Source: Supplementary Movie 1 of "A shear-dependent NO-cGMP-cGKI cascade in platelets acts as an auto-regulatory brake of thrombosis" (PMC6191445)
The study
The authors use mice whose platelets carry a fluorescent cGMP sensor (cGi500) to follow cGMP in living platelets during thrombus formation, and test how nitric oxide (NO) and fluid flow affect it.

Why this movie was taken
It is an ex vivo flow chamber experiment. Thrombi were formed by perfusing blood from sensor mice over a collagen-coated surface, then superfused with buffer at a shear rate of 500 s-1 at room temperature. The NO donor DEA/NO (100 nM) is added to the buffer, and flow is switched off and on while it is present. On-screen labels mark the conditions. The single panel is a false-colour FRET ratio image (CFP/YFP emission, epifluorescence); brighter colours mean higher cGMP. The exact sensor mouse line (ubiquitous or platelet-specific) is not stated for this movie. The printed clock, read as h:min:s, runs from 00:00:00 to 00:13:44 over 413 frames, about 2 s per frame. Scale bar 20 µm.

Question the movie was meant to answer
Does the cGMP signal in platelet thrombi change with the NO donor and with flow, and if so when and where?

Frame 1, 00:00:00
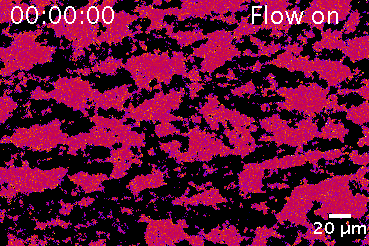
Platelets have stuck to the collagen and to each other, building a carpet of thrombi, many tens of micrometres long and roughly aligned along one axis, probably the flow direction, with bare surface or platelets too sparse for a usable signal between them. In platelets generally, GPVI and integrin α2β1 engage collagen, while activated αIIbβ3 links neighbouring platelets through fibrinogen. The brake on this process is NO: it diffuses in, binds the haem of NO-sensitive guanylyl cyclase and drives synthesis of cGMP, which activates cGMP-dependent protein kinase I and dampens calcium release and integrin activation. Phosphodiesterases, chiefly PDE5, break cGMP down, so its level reflects a running balance. The cGi500 sensor reports that level: cGMP binding reduces FRET and raises CFP/YFP.

At this moment buffer is flowing and no NO donor is marked. The ratio is similarly low across large aggregates and small clusters, with no consistent difference between thrombus centres and edges, so cGMP appears to be at resting level; the pixel-scale speckle is mostly ratio noise. Shear alone is therefore not producing an obvious local signal, although there is no flow-off comparison yet. The experiment will test whether 100 nM DEA/NO raises cGMP, and whether stopping flow changes that response.

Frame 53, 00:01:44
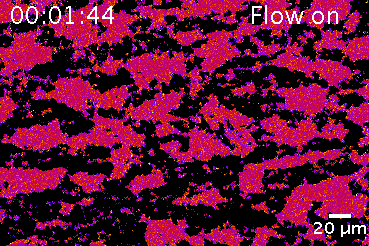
The thrombi hold a nearly steady resting cGMP level through these 104 s of flow, still with no NO donor marked. The CFP/YFP ratio stays low in large aggregates and small clusters alike, with no wave or step. After the first few seconds it creeps up evenly, by less than 2% on the uncalibrated ratio scale. A slight real gain in cGMP cannot be excluded, but the sparsest platelets lose usable signal over the same time, so bleaching of the sensor is a likelier cause. Guanylyl cyclase output and phosphodiesterase breakdown are therefore probably balanced at a low level. With no endothelium in this chamber, the usual major vascular source of NO is absent. A few high-ratio pixels along some thrombus margins more likely reflect slight channel misalignment or weak edge signal than local cGMP.

The large aggregates also keep their outlines and positions, so their collagen and platelet–platelet bonds withstand this shear. They do not visibly grow, as expected when buffer supplies no new platelets. Continuing flow without donor thus produces no cGMP response beyond this slow drift; it does not yet test what switching flow off would do.

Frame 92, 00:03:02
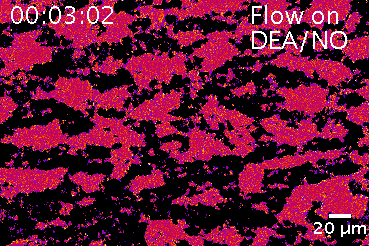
The platelets are just beginning to answer the NO donor. DEA/NO is marked from 2:48, and the CFP/YFP ratio averaged over the large aggregates edges above its slow baseline drift within the next several seconds. By 3:02, after 14 s of labelled exposure, the shift is still slight, hard to see in any single thrombus, but larger than the earlier flicker. No margin or core stands out. Guanylyl cyclase is therefore probably starting to make cGMP a little faster than phosphodiesterases clear it.

In isolated platelets, guanylyl cyclase responds to NO within seconds, so a slow enzyme is an unlikely reason for so small a start. The donor buffer may still be mixing through the tubing. Alternatively, NO is reaching the platelets at a low level: DEA/NO releases NO slowly at room temperature, and phosphodiesterases may be removing much of the cGMP made. These frames cannot separate the two. The thrombi keep their shape and attachment. Flow has not yet been stopped, so its effect remains untested.

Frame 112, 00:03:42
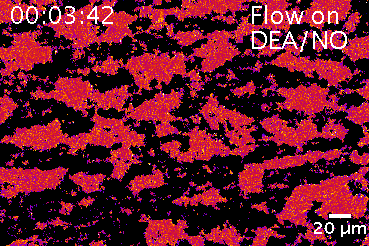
The thrombus platelets are now clearly accumulating cGMP while flow continues. Their CFP/YFP ratio, barely raised at 3:02, stands well clear of the flicker by about 3:10 and climbs steadily and faster through 3:42. The rise is shared by large aggregates across the field, and the small clusters, taken together, rise alongside them. Guanylyl cyclase is therefore probably making cGMP faster than phosphodiesterases remove it.

No front crosses the field, and neither margins nor centres clearly lead. NO diffuses tens of micrometres in well under a second, so it could reach a whole thrombus almost at once. However, epifluorescence blends the thrombus depth and could hide a difference between surface and core.

The gradual, accelerating start fits donor-containing buffer progressively replacing the old buffer and NO building up slowly, though phosphodiesterase activity could also shape it. The large thrombi keep their shape and attachment, so this early rise does not visibly loosen them. With flow unchanged throughout, the rise follows donor addition rather than a flow switch.

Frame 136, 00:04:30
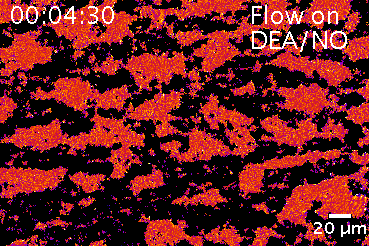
The thrombus platelets keep accumulating cGMP under uninterrupted flow, and the increase above baseline nearly doubles between 3:42 and 4:30. The CFP/YFP ratio climbs without a jump or plateau, though more slowly toward the end, and large aggregates across the field rise together, with neither margins nor cores clearly leading. Synthesis by guanylyl cyclase therefore still outpaces breakdown, by a shrinking margin.

In isolated platelets, a strong NO pulse gives a cGMP spike within seconds. It then falls as cGMP binds PDE5 and promotes its phosphorylation, speeding hydrolysis. No such spike or decline appears here. The climb over more than a minute suggests a weak NO input that is probably still building at the platelets, with phosphodiesterases removing much of the cGMP made. The ratio alone cannot separate rising NO from a slow approach to balance.

The large thrombi remain attached and keep their outlines, so this rise does not visibly break established bonds. With flow unchanged, this is the flow-on response against which a stop can be compared.

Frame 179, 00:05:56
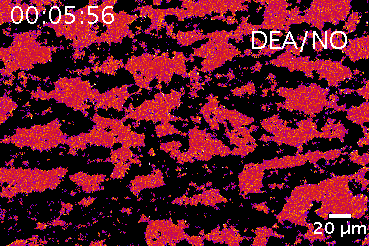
The platelets lose much of their cGMP within seconds of flow stopping, although DEA/NO is still marked. While flow continued after 4:30, the CFP/YFP ratio kept climbing, but ever more slowly, up to about 5:48, so synthesis and breakdown were approaching balance without quite reaching it. The flow-on label disappears at 5:48. From about 5:52 the ratio plunges in large aggregates across the field, without a clear margin or core lead, and by 5:56 it is back near its 3:42 level. About two-thirds of a build-up that took three minutes is thus lost within 8 s of the label change.

Phosphodiesterases would clear cGMP this fast once synthesis falls; in other flow-chamber work on mouse thrombi, PDE2, PDE3 and PDE5 all take part (PMC4565127). Flow may mechanically enhance NO-driven guanylyl cyclase activity, or it may simply replenish NO that platelets and chamber materials consume. Donor exhaustion is unlikely to act so abruptly, since DEA/NO has a half-life of about 16 minutes at room temperature (PMC4070026). The thrombi keep their outlines and position, arguing against detachment or a large focus shift. Restarting flow will test reversibility.

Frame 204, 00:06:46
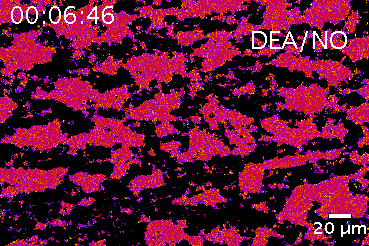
Without flow, the thrombus platelets finish losing the cGMP they had built up and settle at a low level, even though DEA/NO remains marked. The CFP/YFP ratio keeps dropping after 5:56, and about nine-tenths of the fall is complete by 6:04. A small slow tail follows, and the ratio is almost flat through 6:46 with no rebound. It ends close to its pre-donor level; the slight excess is no larger than the slow baseline drift could explain.

The main fall is roughly exponential with a time constant of about 4 s, which suggests phosphodiesterases rapidly draining the pool after guanylyl cyclase output drops, until a new balance is reached. The slow tail may be NO leaving the still buffer or cGMP coming off its binding proteins. DEA/NO left in the chamber should keep releasing NO, so either flow sensitises the platelets' cGMP synthesis, or NO near them is consumed or lost faster than the static donor replaces it. Large aggregates fall together, without a consistent margin or core lead, which does not separate these explanations. Their outlines stay intact, so the platelets' bonds persist as this brake weakens.

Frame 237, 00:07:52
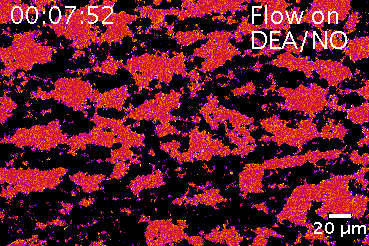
Restarting flow makes the thrombus platelets build up cGMP again, and much faster than during the first exposure. Without flow, the CFP/YFP ratio stays low and flat. The flow-on label returns at 7:38, the ratio starts to lift at about 7:44, and it jumps between 7:48 and 7:52, regaining about half of its earlier flow-on increase in large aggregates across the field. Margins and cores show no consistent order.

This reversal argues that the earlier fall was not caused by photobleaching, an exhausted donor supply or lasting loss of guanylyl cyclase activity. The first rise needed more than a minute after the donor label to reach half its height; this one needs about 14 s after the flow label. Donor buffer probably already fills the tubing, so less delivery delay is expected. Flow could be renewing NO at the platelets or mechanically boosting NO-driven cGMP synthesis; both would switch on together here. Baseline flow without donor gave only a slow drift, so flow apparently needs NO to act. The aggregates keep their outlines, which argues against a focus shift or loss of platelets.

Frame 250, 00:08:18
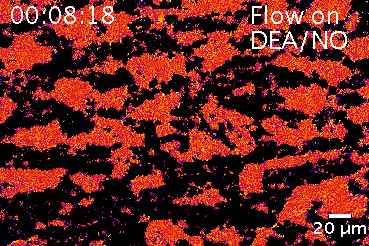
The thrombus platelets regain most of their NO-driven cGMP and reach a new plateau now that NO and flow are present together. Their CFP/YFP ratio climbs from 7:52 to about 8:06, less steeply than at first, then changes little through 8:18. Synthesis has therefore come close to balance with breakdown, near the level reached late in the first flow-on period.

The build-up takes about 20 to 25 s from its first sign, with a time constant of about 8 s, roughly twice that of the fall after flow stopped. When synthesis steps up or down against constant phosphodiesterase activity, the breakdown rate should set the same pace both ways. The slower rise therefore hints that synthesis did not step on at once, probably because flow or NO at the platelets took seconds to recover, although a change in phosphodiesterase activity could also contribute. Both speeds point to rapid turnover of the pool, and they suggest that slow NO arrival, rather than slow platelet enzymes, stretched out the first rise. This timing does not separate renewed NO supply from mechanical enhancement of guanylyl cyclase.

Large aggregates across the field rise together, with no consistent margin or core lead, and keep their outlines and attachment. The returning cGMP brake does not visibly dismantle established platelet bonds.

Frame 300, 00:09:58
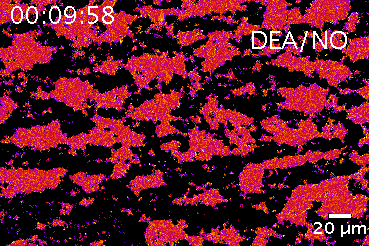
The thrombus platelets again lose cGMP within seconds when flow stops, repeating the first flow-off response with DEA/NO still marked. While flow continued, their CFP/YFP ratio hovered around its 8:18 level until about 9:05, then stepped slightly up by 9:30 and held there until the stop. It also wobbled by a small amount, including brief dips near 8:32 and 9:04, and did so in step across the field. Such shared wobble was absent during flow without donor, so it probably reflects small changes in flow or NO delivery that fast cGMP turnover follows. PDE5 feedback, which in isolated platelets cuts a strong cGMP response short, produced no lasting decline here. The flow-on label disappears at 9:52, the ratio turns down by 9:54, and by 9:58 about two-thirds of the flow-dependent rise is gone in large aggregates across the field, with no clear margin or core lead.

The repeat makes a chance drift unlikely and ties the high cGMP level to flow while NO donor is present. So fast a loss means guanylyl cyclase output has fallen while phosphodiesterases remain active. It could reflect lost mechanical enhancement of the cyclase or local NO depletion in still buffer; a second stop cannot separate them. The aggregates keep their outlines, so their platelet bonds hold through these swings.

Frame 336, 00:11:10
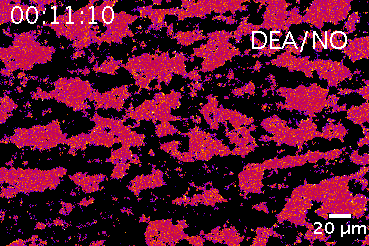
The thrombus platelets finish draining their flow-dependent cGMP and settle at a low level, as they did in the first stop. Their CFP/YFP ratio falls further from 9:58 to about 10:22, then stays flat within flicker through 11:10, with DEA/NO still marked and no flow label. Large aggregates fall together, without a clear margin or core lead.

The plateau suggests that phosphodiesterases have brought the pool down to match a weaker guanylyl cyclase output. At room temperature DEA/NO has a half-life of roughly a quarter of an hour, so 100 nM in still buffer should release only about 0.1 nM NO per second. The lack of a rebound means that this trickle either is consumed or lost as fast as it forms, or cannot drive the cyclase well without shear. Supply and mechanical sensitisation both remain possible. The aggregates keep their outlines, so the platelets stay bound as cGMP falls.

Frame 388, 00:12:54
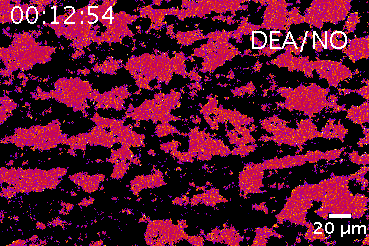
The thrombus platelets hold their low, flow-off cGMP level for another 104 s, with DEA/NO still marked and no flow label. The CFP/YFP ratio stays flat within flicker in the large aggregates, and neither margins nor cores rise.

About three minutes have now passed since flow stopped, longer than the platelets needed to rebuild cGMP after the earlier restart. A merely slow response to donor in still buffer is therefore unlikely. Synthesis by guanylyl cyclase and breakdown by phosphodiesterases are probably balanced again. If lingering PDE5 activation alone were holding cGMP down, some recovery might be expected as that feedback faded, but none appears. NO depletion near the platelets and loss of a mechanical boost to the cyclase both remain possible, because steady low cGMP fits either. The aggregates keep their outlines and attachment.

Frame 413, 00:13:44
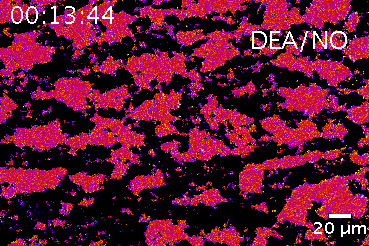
The thrombus platelets stay at their low, flow-off cGMP level to the end of the movie, with DEA/NO still marked. Their CFP/YFP ratio changes no more than the flicker between neighbouring frames, and no margin or core rises. It sits slightly above the pre-donor level, which could be a little NO-driven cGMP or the slow drift already seen before the donor. The aggregates remain attached.

Nearly four minutes have passed since flow stopped. At DEA/NO's room-temperature half-life of about 16 minutes (PMC4070026), most of the donor present at the stop should remain, so its decay alone is a poor explanation for low cGMP.

Across the movie, flow without donor gave only a slow drift, donor with flow raised cGMP twice, and each stop removed about nine-tenths of the rise within roughly 15 s. The response spans whole thrombi, though epifluorescence could hide surface–core differences. Flow thus controls NO-driven cGMP here, probably by shifting guanylyl cyclase output against continuing phosphodiesterase breakdown. Whether shear sensitises that pathway or flow renews NO remains open; varying shear while holding NO at the platelets constant would separate them.

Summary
Platelets bound to collagen and to each other carry a cGMP brake: NO activates guanylyl cyclase, and phosphodiesterases break down the cGMP it makes. The cGi500 CFP/YFP ratio reports the balance. Under flow without donor, cGMP stayed near rest, with only a slow upward drift of the ratio that bleaching could explain. DEA/NO was marked at 2:48. cGMP began to rise within several seconds, was clearly up by about 3:10, reached half its eventual increase just before 4:00, and was still climbing slowly at 5:48. Flow stopped at 5:48; about two-thirds of the rise was gone by 5:56 and nine-tenths by 6:04, and cGMP stayed low with donor still marked. Flow returned at 7:38; cGMP lifted from about 7:44, was half restored by 7:52 and near its plateau by 8:06, with a small further step by 9:30. A second stop at 9:52 removed nine-tenths of the rise by about 10:04, and cGMP stayed low to 13:44. The simplest reading is that flow raises NO-driven synthesis and phosphodiesterases drain the pool, with a time constant of about 4 s, when flow stops. The large thrombi kept their outlines, so these swings did not visibly dismantle existing platelet bonds. Height is invisible here, and in other work NO lowered preformed thrombi without changing their area (PMC5813033).

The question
Yes: platelet cGMP rises with the NO donor under flow, falls when flow stops, and recovers when flow resumes. Compare 0:00 (resting), 3:42 (rising), 6:46 (low without flow), 7:52 to 9:42 (recovering, then restored), and 9:58 to 13:44 (falling, then low). The movie answers "if" and "when" clearly, with two stops and one restart in one field. "Where" is answered partly: every large thrombus measured responds, nearly all small clusters do too, and margins and cores move within about 2 s of each other, but epifluorescence blends depth. Flow was never stopped without donor. The movie cannot tell shear sensing from NO renewal.

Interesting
1. Platelets rebuilt cGMP much faster after the restart (half-way in about 14 s) than at first exposure (more than a minute). This probably reflects donor already filling the tubing, though primed cyclase is possible. I am sure of the difference, unsure of the cause. A tracer dye mixed with donor, or local NO measurement, would test it.

2. cGMP held or crept upward during flow, without the spike and decline that PDE5 feedback produces in isolated platelets given strong NO. Small wobbles shared across the field appeared only with donor and flow together, as if fast turnover let cGMP follow small changes in flow or NO delivery. Still buffer should release about 0.1 nM NO per second (half-life from PMC4070026), and platelet guanylyl cyclase is reported to be about three times less sensitive than the 0.28 nM half-maximum of vascular muscle (PMC3395022). Unless NO is removed quickly, it should reach that range within about 10 s, so the lack of rebound points to rapid NO removal or weaker cyclase without shear. I am confident of the wobble, unsure of its source. Logged flow rate, NO measurement and donor steps with and without phosphodiesterase inhibitors would test this.

3. Thrombi responded almost together, apparently through their whole area. In the study's confocal in vivo movie, by contrast, a control thrombus shows a higher ratio in its outer zone than in its core, and one lacking platelet NO-sensitive guanylyl cyclase stays lower overall. If shear acts directly, sheltered platelets might be expected to respond less. Depth blending, thin thrombi or NO supply throughout could explain the uniformity here, so this is tentative. Confocal ratio imaging, with viscosity changing shear at matched NO, would test it.

